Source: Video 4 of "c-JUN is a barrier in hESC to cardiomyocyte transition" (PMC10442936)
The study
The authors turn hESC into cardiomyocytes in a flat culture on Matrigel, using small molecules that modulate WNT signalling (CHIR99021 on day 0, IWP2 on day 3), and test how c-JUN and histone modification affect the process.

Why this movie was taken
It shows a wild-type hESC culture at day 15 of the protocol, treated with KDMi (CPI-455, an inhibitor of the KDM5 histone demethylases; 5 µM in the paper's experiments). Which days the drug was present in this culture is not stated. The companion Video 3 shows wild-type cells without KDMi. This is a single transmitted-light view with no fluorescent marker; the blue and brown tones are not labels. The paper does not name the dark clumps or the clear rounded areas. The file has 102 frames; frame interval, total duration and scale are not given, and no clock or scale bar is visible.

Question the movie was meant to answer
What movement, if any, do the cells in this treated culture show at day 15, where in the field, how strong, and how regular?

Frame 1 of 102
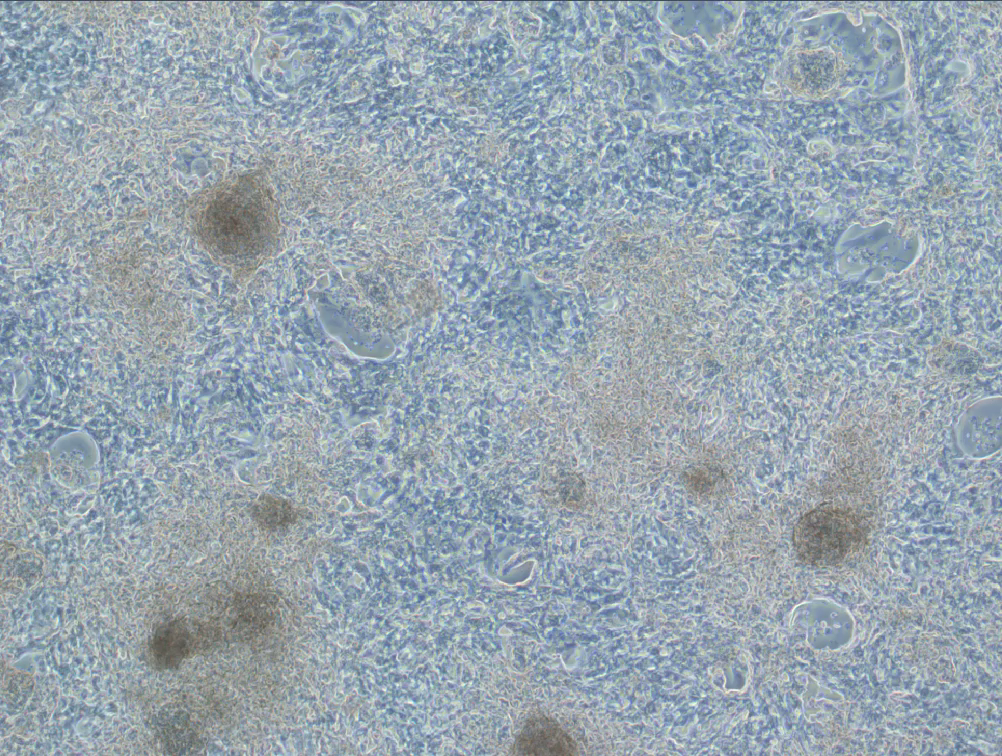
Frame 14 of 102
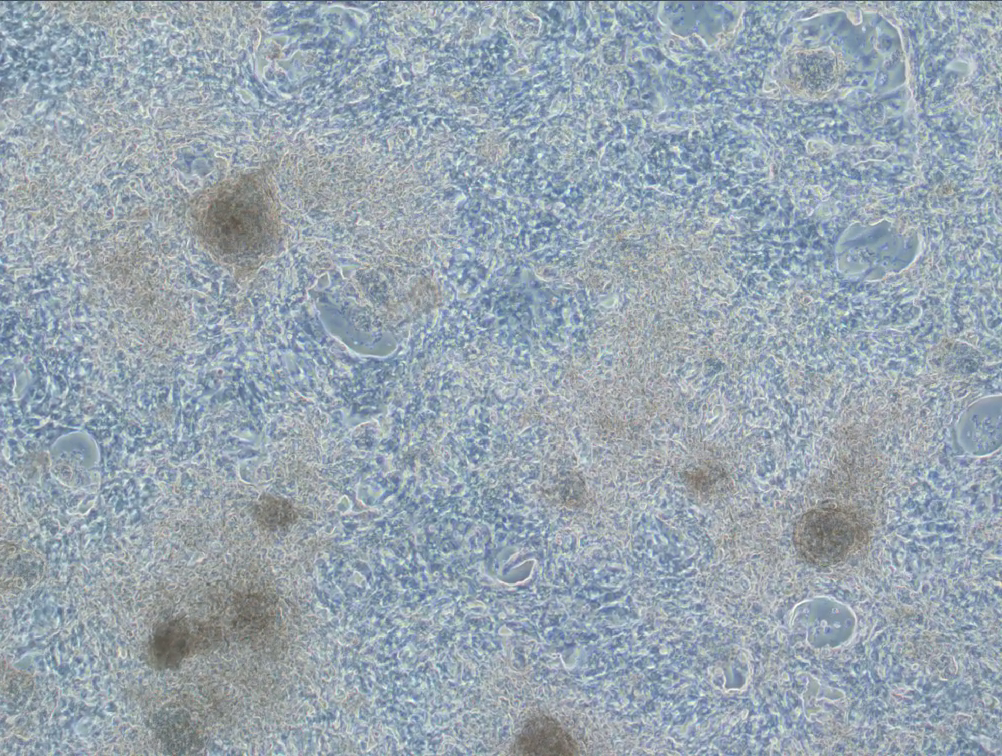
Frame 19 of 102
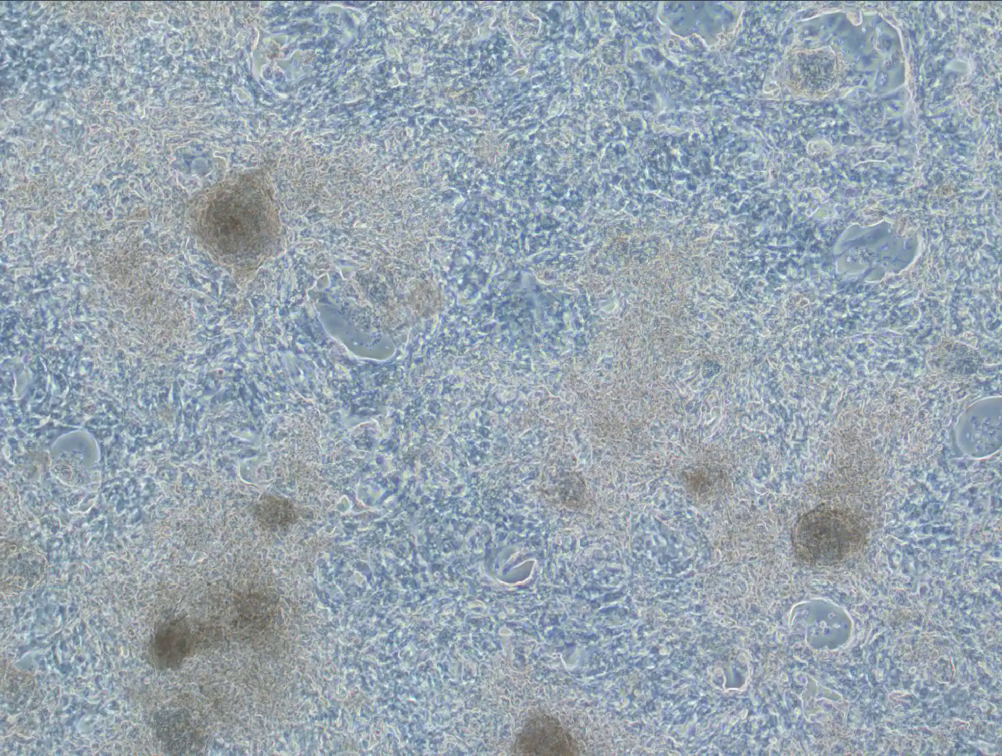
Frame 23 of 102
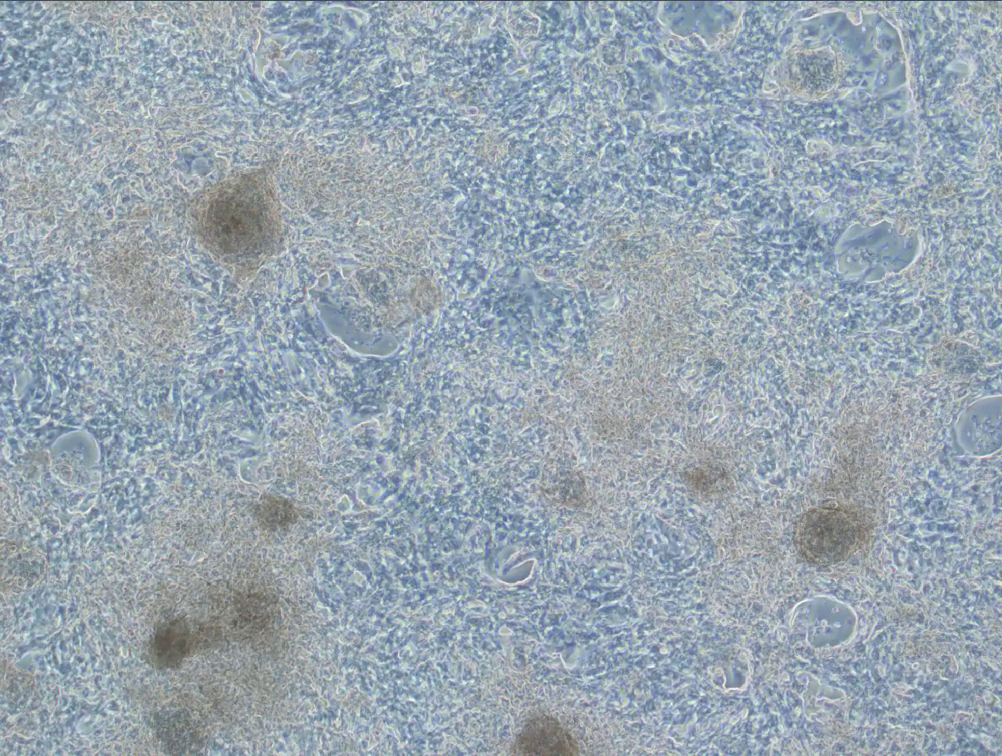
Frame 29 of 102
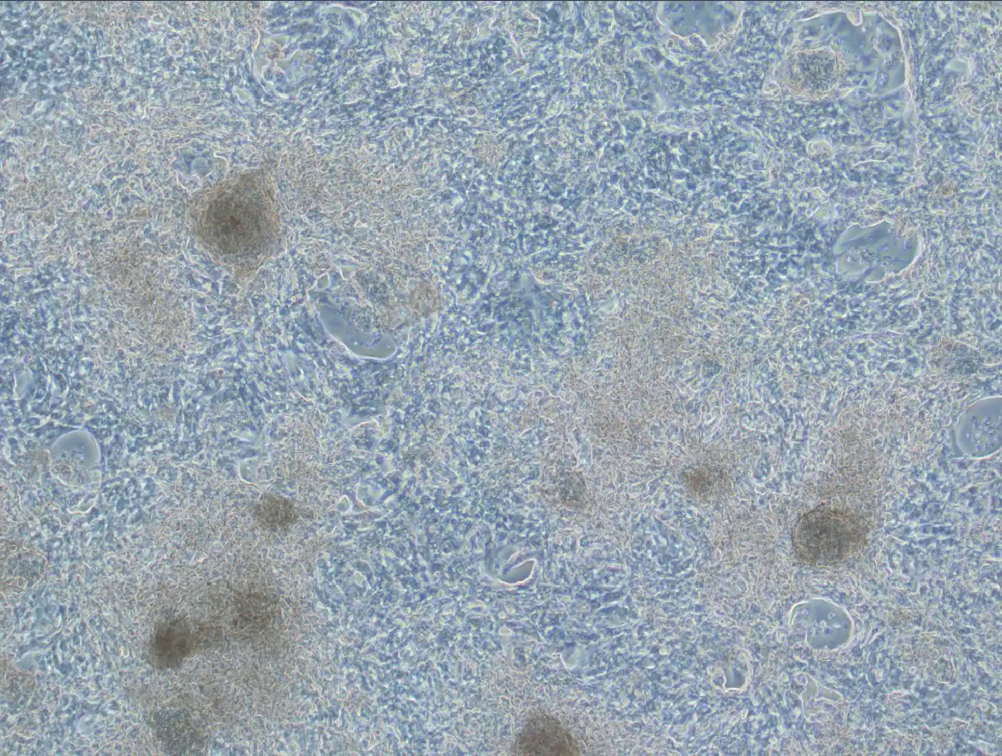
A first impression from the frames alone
One regular rhythm, with neighbouring regions answering three, two or mainly one beat of every three. From the motion recorded in the notes, the lower-left sheet is tugged about every 3.3 frames to the end. The area right of the upper-left mound is squeezed on two beats of three. The centre-right patch is squeezed strongly mainly on the third (18-19, 28-29, 38, 48, 58, 68, 78, 88, 97-98). Impulses that fail to enter a region (3:2 and 3:1 block) or locked pacemakers would produce such fixed ratios; this cause is inference. The background describes only a day-15 culture and gives no reason to expect a mixed-ratio pattern that holds for about ten sequences. The downsized contact sheets do not resolve these small shifts, so the claim rests on the earlier motion readings.

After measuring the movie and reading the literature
Neighbouring heart-cell regions skip every third beat
In one dish of lab-grown human heart muscle cells, one part of the sheet contracts on every beat while an adjoining belt contracts on two beats and rests on the third in nearly every one of ten cycles, and the patch between them shortens strongly mainly when the belt rests.

No voltage or calcium was recorded, so what is seen here is contraction; the electrical cause is untested.

The sheet in Video 4 does not beat as one. Local area strain repeats every 9.88 frames, a cycle that holds three beats of 3.28 frames, with spectral lines at exact multiples. The lower-left sheet contracts on all three: a strain peak appears on beats one, two and three in 10, 9 and 10 of ten cycles. An adjoining belt contracts on two and rests on the third: 10, 10 and 0 cycles right of the upper-left mound, 10, 10 and 0 in the right belt, 8, 10 and 0 in the top belt. The centre has a strong third-beat peak in ten of ten cycles, with smaller or missing ones before it.

With so few frames per beat, sampling was the first suspect. An undersampled 1:1 beat would put its false line near 0.087 and nothing at 0.101 or 0.203. Flow-free pixel analysis shows the same regional lines. In the three companion movies 87-99% of pixels have a single peak per cycle. The observation stands, with a correction of where the third-beat patch lies.

The reader's cause is partly supported. Failure of every third beat to enter the belt is the likeliest reading, but locked pacemakers and failure to contract remain open. The classical Wenckebach sign, a later second beat before the drop, is clear in one belt area of three and absent in the top belt.

The "one in three" patch is probably, but not certainly, a tug of war. Its motion opposes the top belt, a correctly timed top-belt trace predicts it far better than a shifted one (0.74 against 0.27-0.43), and the opposition survives removal of the shared cycle (-0.57). Against this, a regression on all three belt areas is not specific to timing, the right belt shows no residual coupling, and the centre's early beats are often undetectable at stricter thresholds. True 3:1 block there is not excluded.

One treated movie cannot say anything about KDMi, and frame rates are not given.

The paper says only that contractions looked stronger, and in review the authors state that beating strength was not measured; Fig 5 plots no beating. The nearest result I opened, PMC9299844, shows neighbouring areas with different peak numbers within one beat. What is left as new is a stable 3:2 contraction ratio between adjoining regions of one unpaced sheet: a new case of a known kind.

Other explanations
1. Mutually locked pacemakers at 3:2 (about 15%). For: exact ratio. Against: uneven belt beats, gaps 1.1 and 1.9. Not excluded.
2. One electrical beat per 9.88 frames with multiphasic mechanics on rigid plastic (PMC9299844), or one wave visiting regions in turn (about 15%). For: 9.88 frames lies within the V1-V3 beat periods, 7-13 frames, if frame rates match. Against: three nearly equal pulses about a third of a cycle apart over 38% of the field; V1-V3 are 87-99% single-peaked.
3. Belt excited on every beat but failing to contract on the third, for example by calcium-release failure (about 15%). Cannot be tested here.
4. For the centre only: true electrical 3:1 block, or weak alternating contraction (about 35%). For: small or missing beat-1 and beat-2 peaks. Against: low-threshold peaks 6/8/10 and 8/9/10, residual opposition to the top belt. The far-right strip could be 3:1 or passive; belt model R2 0.44 only.
5. Aliasing or dropped frames (under 3%): line positions, simulation, regional differences and other movies speak against.

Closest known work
Nearest: PMC9299844 (opened in passages). hiPSC-CM monolayers on rigid plastic show neighbouring grid squares with single- and multi-peaked contraction despite identical action potentials. Same: neighbouring regions differ in peak number; mechanical interaction. Differs: peaks within one excited beat, no evenly spaced 3-versus-2 ratio. Left as new: a stable 3:2 contraction ratio between adjoining regions of one unpaced sheet.
PMC10480244 (opened in passages): myofibroblasts reduce 1:1 capture of hiPSC-CMs. Differs: imposed pacing.
PMC7070090 (opened in passages): spontaneous re-entry at 2-4 Hz in hiPSC-CM rings, about 0.2 Hz without. A possible source of a fast rhythm; no regional block in the passages.
PMC8886216 (opened in passages): video maps of regional synchrony with multi-peak episodes; transient, no fixed ratio in the passages.
PMC7511828 (opened in passages): hiPSC-CM sheets, centre possibly passively stretched. Same mechanical idea, no block.
PMC5644204 and PMC5339708 (opened by keyword): no Wenckebach or 3:2 passage returned.
n:m block in excitable tissue is textbook knowledge; searches returned clinical cases.

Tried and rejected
- Aliasing of one 1:1 beat: rejected.
- Two-beat alternation: no gain.
- Flow artefact: same lines in flow-free PCA.
- Multiphasic twitch as a general property of these cultures: not in V1-V3.
- Wenckebach delay throughout the belt: holds in 1 of 3 areas.
- Three-belt regression as proof of mechanical pull: withdrawn, a one-beat shift fits as well.
- Centre upstrokes on every beat in every cycle: not upheld, counts depend on threshold.
- Far-right strip as follower of the belt: unresolved.
- One failed script was rerun as a check.

